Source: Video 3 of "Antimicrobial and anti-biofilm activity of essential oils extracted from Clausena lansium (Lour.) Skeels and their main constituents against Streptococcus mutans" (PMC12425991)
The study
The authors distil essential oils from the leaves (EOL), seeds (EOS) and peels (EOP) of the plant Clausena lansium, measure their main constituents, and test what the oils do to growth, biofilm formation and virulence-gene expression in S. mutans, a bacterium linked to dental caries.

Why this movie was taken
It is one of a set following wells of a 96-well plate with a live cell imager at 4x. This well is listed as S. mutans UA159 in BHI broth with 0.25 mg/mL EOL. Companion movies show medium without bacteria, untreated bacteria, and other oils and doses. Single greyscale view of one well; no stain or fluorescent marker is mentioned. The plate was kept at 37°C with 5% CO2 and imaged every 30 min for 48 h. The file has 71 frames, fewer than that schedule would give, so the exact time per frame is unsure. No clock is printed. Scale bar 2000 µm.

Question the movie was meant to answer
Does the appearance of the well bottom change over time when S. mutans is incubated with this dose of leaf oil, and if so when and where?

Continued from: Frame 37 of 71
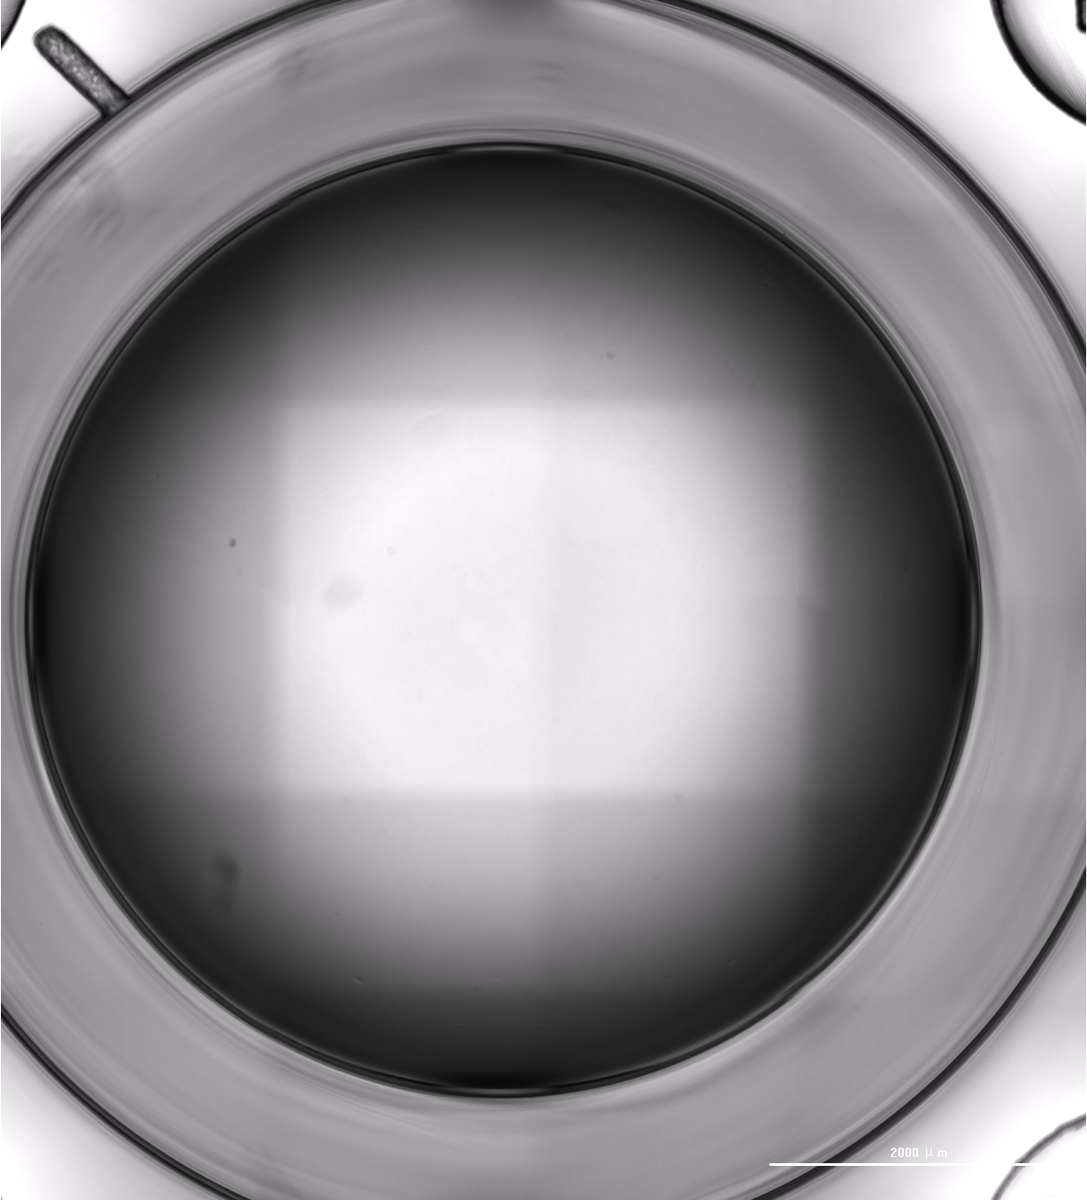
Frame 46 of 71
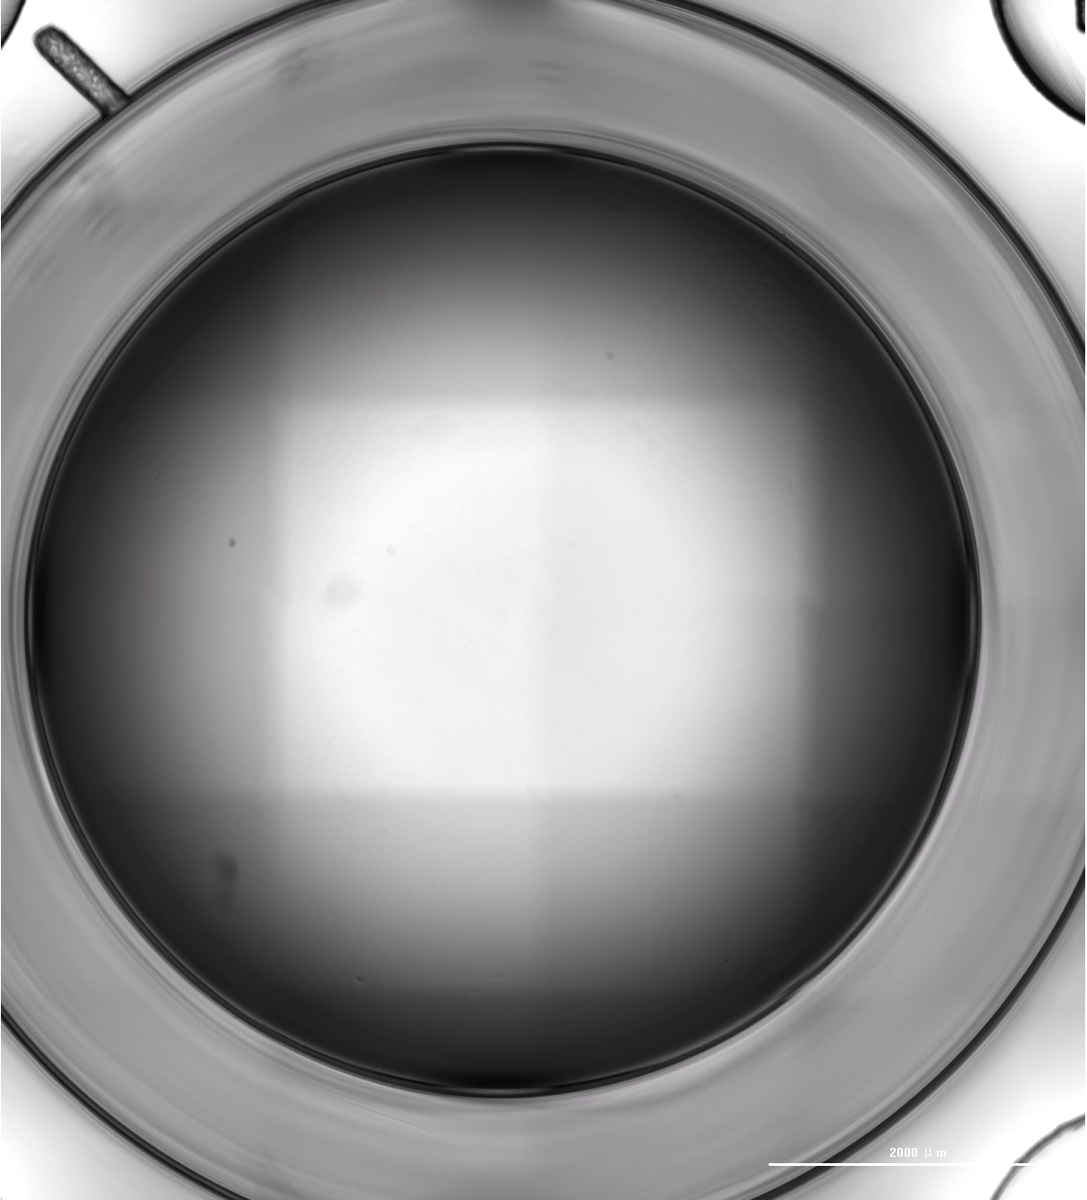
The bacteria still build up no visible population at roughly 22 to 31 hours. The floor between the lasting marks stays smooth, those marks have not grown, and the broth is no dimmer. The faint pale spots near the centre fade or shift between frames, so they show no attachment.

This long quiet is unlike a normal stationary phase, in which cells stop dividing after using up sugar and acidifying the medium. A culture that had reached that point should have left haze or a settled layer, and none has appeared at any stage. The broth therefore probably still holds most of its nutrients, which makes starvation an unlikely cause of the arrest. Lasting membrane damage from the oil remains a reasonable guess, though low metabolism without division would be invisible here. Any survivors would still have food for regrowth, so the remaining hours continue to test for late escape.

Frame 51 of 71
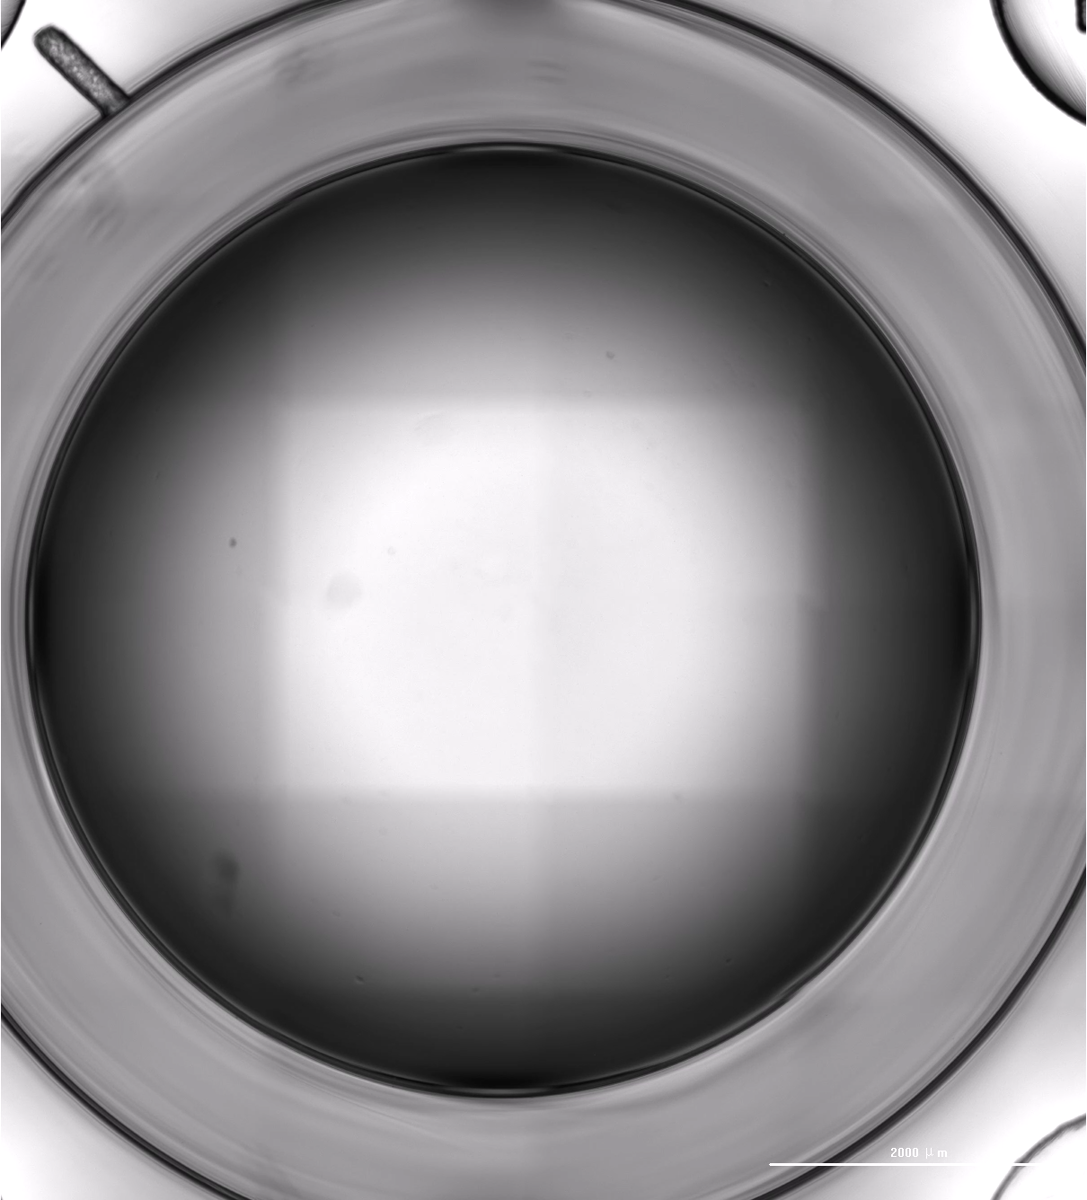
The bacteria still show no visible growth at roughly 25 to 34 hours. The floor between the lasting marks stays smooth, those marks keep their size, and the broth is no dimmer. A faint, irregular trace near the centre is clearest only in the latest frame, so it does not yet count as a founding colony.

The lack of both film and haze also bears on what the oil is probably blocking. If it only stopped the cocci from attaching, for example by lowering adhesin or glucosyltransferase expression, they should still multiply in suspension, then cloud the broth or settle as loose sediment. Neither has appeared, so this dose more likely acts on growth or survival itself, with the missing film a consequence of too few cells. Light transmission at 4x is a coarse measure, though, and a sparse suspension could escape notice; optical density or plate counts would test this.

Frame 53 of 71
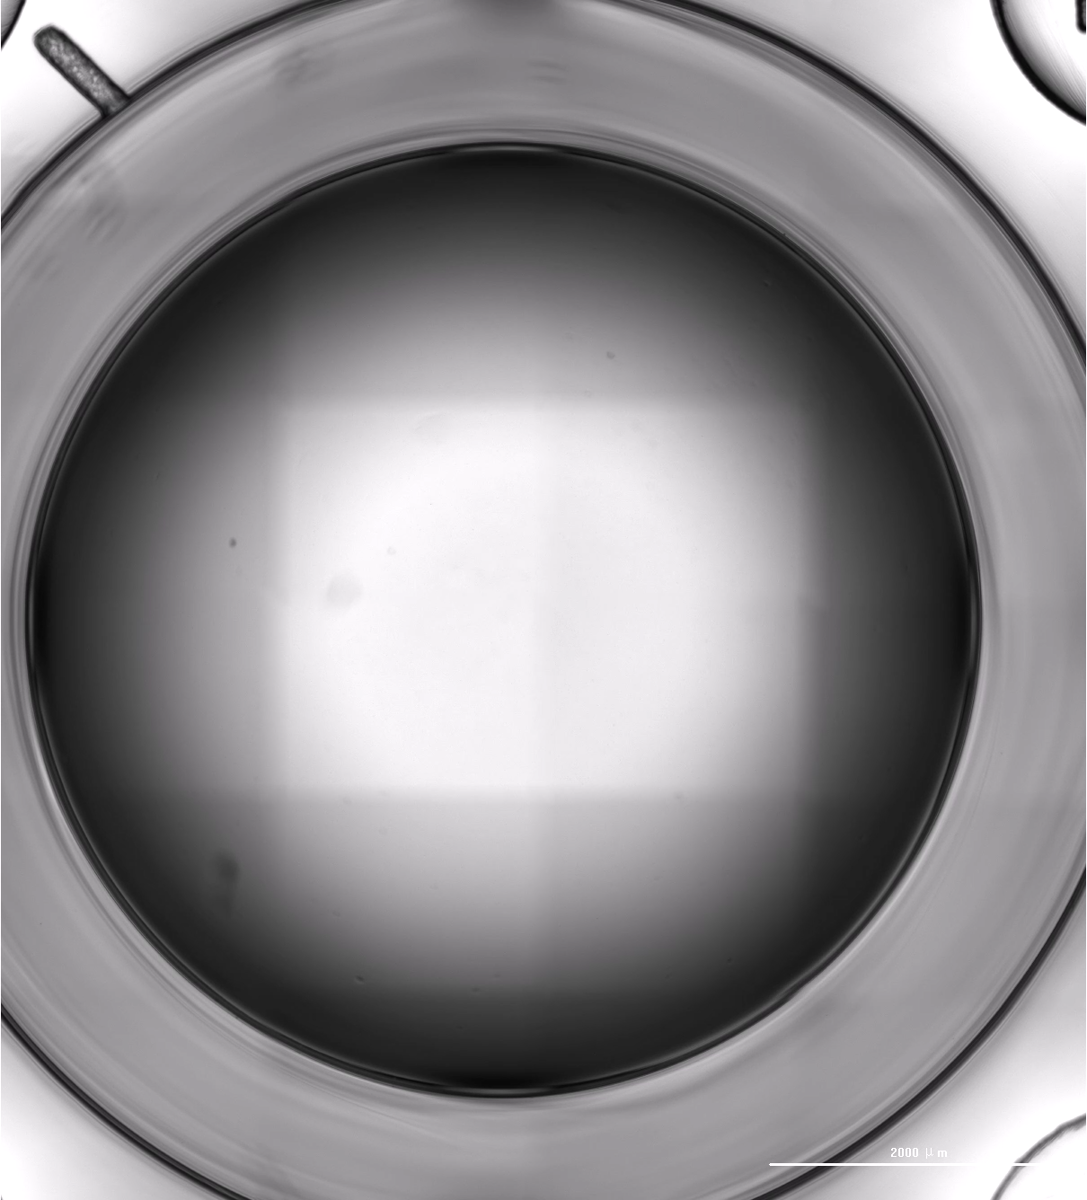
The bacteria still show no visible growth at roughly 26 to 36 hours. The faint irregular trace near the centre of the floor has already faded, so it was not a founding colony; attached, dividing cocci should have held their place and thickened. The floor is otherwise as smooth as before, the lasting marks have not enlarged, and the broth is no dimmer. A brief step in brightness across one quarter of the well was a tile-stitching error that reversed by the next frame, not a patch of film forming and detaching.

This interval is only about an hour or so, roughly one doubling at best for a healthy culture, so it adds little to the case for lasting arrest or killing. It does remove the latest candidate for escape from the oil.

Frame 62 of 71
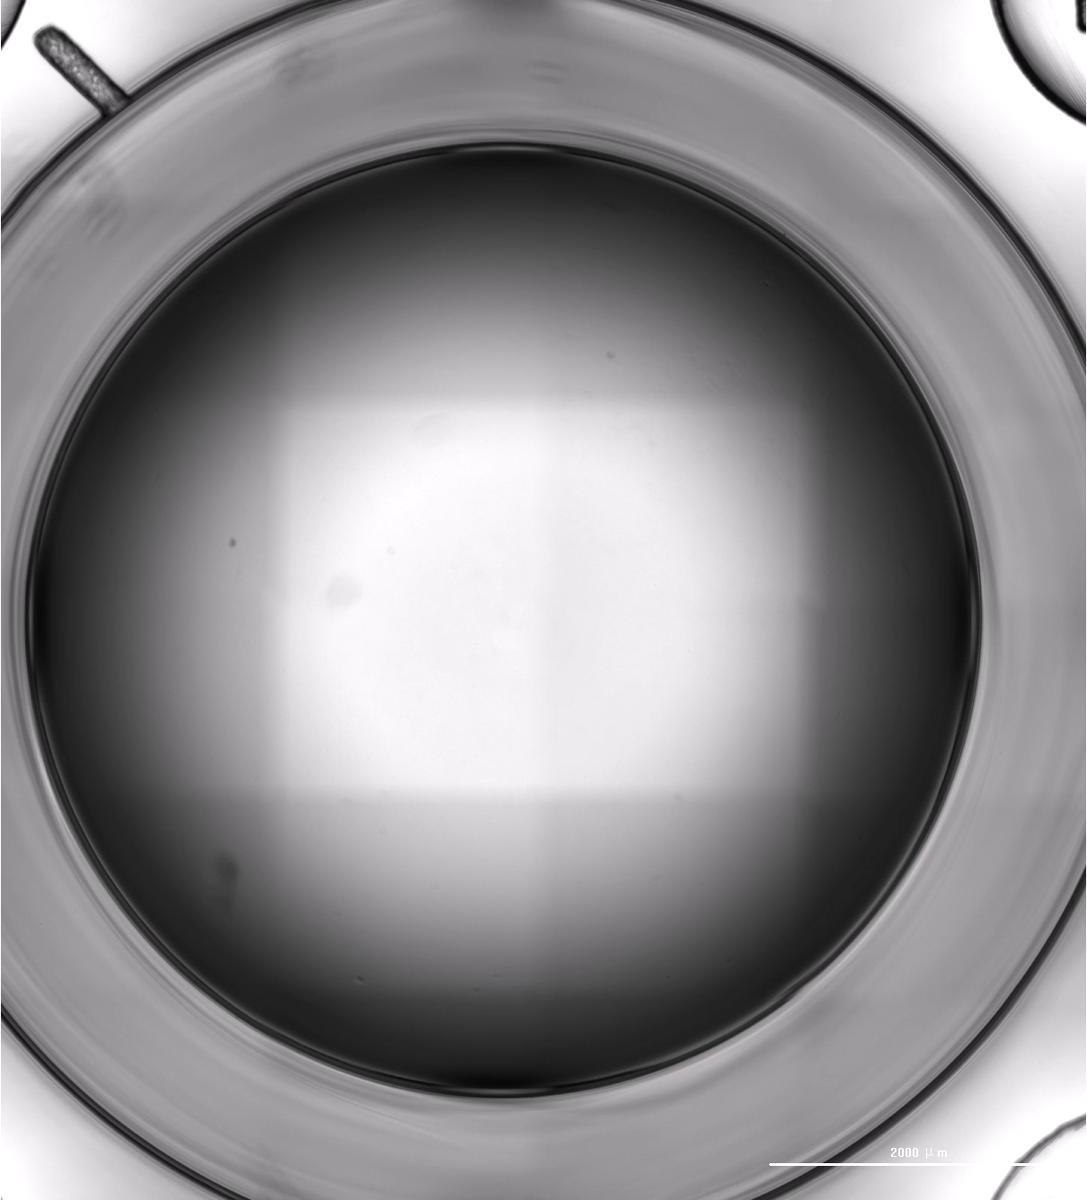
The bacteria still show no visible growth at roughly 30 to 42 hours. The floor has gained no film, granules or colonies, the broth is no dimmer, and the lasting marks keep their size. A pale spot near the centre of the floor shows late in this interval, but it shifts between frames and is brighter than its surroundings. It is therefore more likely a drifting oil droplet or condensation on the lid than attached cocci.

This wait starts to test even rare survivors. One coccus would need about 13 or 14 doublings to form a clump of some ten thousand cells, probably large enough to see at 4x, or roughly 14 to 28 hours at the doubling times cited earlier. A few cells that resumed normal growth early and stayed together should now be visible. Late-waking, slow-growing or scattered survivors remain possible, so lasting arrest and complete killing still cannot be told apart.

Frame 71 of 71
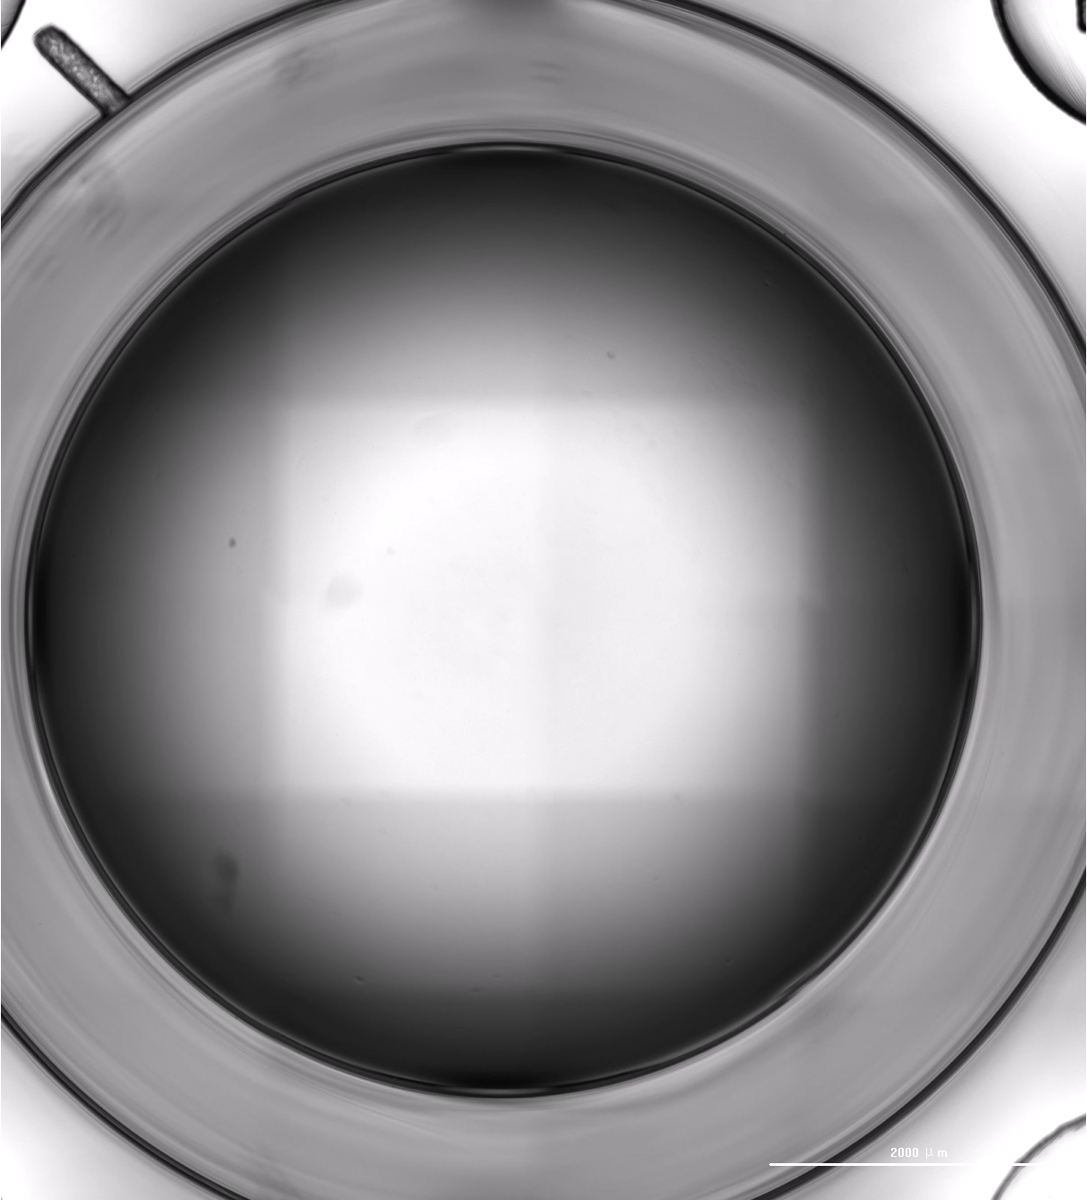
The bacteria end the recording, at roughly 35 to 48 hours, without any visible population. The floor still carries no film or colonies, the broth is no dimmer, and the lasting marks have not grown. The pale spot near the centre has not stayed in place, which fits a drifting droplet or condensation better than attached cocci. Faint mottling there in the last frame is no stronger than the earlier passing traces, and nothing follows to test it.

Over the whole movie, then, the cells show neither the growth nor the late escape that this assay could detect. The companion wells give that silence meaning. Untreated bacteria darkened their well within hours, about half this dose let a few clumps emerge only near the end, and about a quarter let colonies cover roughly a fifth of the floor. The simplest reading is that 0.25 mg/mL of leaf oil stopped multiplication early and left too few cells to build a film. Membrane damage is a plausible route, since an emulsion of this plant's leaf oil altered membrane permeability in Staphylococcus aureus (PMC10957740), but nothing here shows it. The movie list labels this dose bactericidal, which favours killing over arrest; the frames cannot distinguish them. No well with only the vehicle used to disperse the oil is listed, so a vehicle effect is not excluded.

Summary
*Streptococcus mutans* is a chain-forming coccus that ferments sugars to acid. In the companion untreated well it clouds the BHI broth within hours and turns the well nearly dark by frame 11. Here it was incubated with leaf oil, whose hydrophobic constituents could disturb its membranes and energy supply.

The bacteria built no visible population at any point in the 35 to 48 hours recorded. By frame 8 (3.5 to 5 hours), when untreated cells had already clouded their broth, ordinary lag no longer explained the quiet. By 18 to 25 hours (frame 37), the floor still carried no film or colonies, although colonies were then becoming visible at about a quarter of this dose. No late escape was visible by frame 71. Because neither haze nor sediment appeared, the oil probably acted on growth or survival rather than on attachment alone. Membrane damage is a guess here, supported by work on *Staphylococcus aureus* with this plant's leaf oil (PMC10957740). Dead and dormant cocci would look alike at 4x, though the movie list labels this dose bactericidal.

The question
The bacteria did not visibly change the well bottom: no film, granules or colonies appear in frames 1, 11, 37, 51 or 71. What does change runs against growth. About two-thirds of the fine central specks fade by frame 4, and the centre brightens by about 10% by frame 11, 17% by frame 37 and 20% by frame 71. Faint central traces come and go, as around frame 51. The movie answers clearly whether dense growth became visible over the well-lit floor. It answers only partly for sparse cells, a thin film or growth at the dark margin. Compared with the untreated well, and with the graded escape at lower doses, the result points to the oil treatment. A vehicle-only well is not among the movies.

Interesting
The broth in this well cleared slowly, fastest early on, while the surrounding plastic stayed constant and cell-free broth brightened only about 4% over the unsaturated floor. The lamp is therefore not the cause, and untreated cells did not dim their well at the start, so cell loss is not either. An oil emulsion was probably clearing or evaporating, which could lower the dose the cells face; a meniscus change remains possible, and starting dimness did not rank with dose across wells. Confidence is moderate that the change lies in the well, low for its mechanism. Sterile oil wells and timed gas chromatography of oil in the broth would test it.

The bacteria escape later as the dose rises: colonies stand out by about frame 37 at 0.06 mg/mL, a few clumps by about frame 62 at 0.12 mg/mL, and none here by frame 71. This fits oil leaving fewer or slower survivors at higher doses, so a longer recording might still reveal regrowth. Confidence is moderate, with one well viewed per dose. Plate counts over time would separate survivor number from lag length.

A few tiny specks near the edge of the floor, unclear in frame 1, hold their positions from frame 37 to 71 without growing into colonies. They could be settled, arrested cell clumps, though debris coming into focus is more likely. Confidence is low. Live/dead staining at high magnification, followed by washing into oil-free broth, would show whether they contain cocci able to regrow.

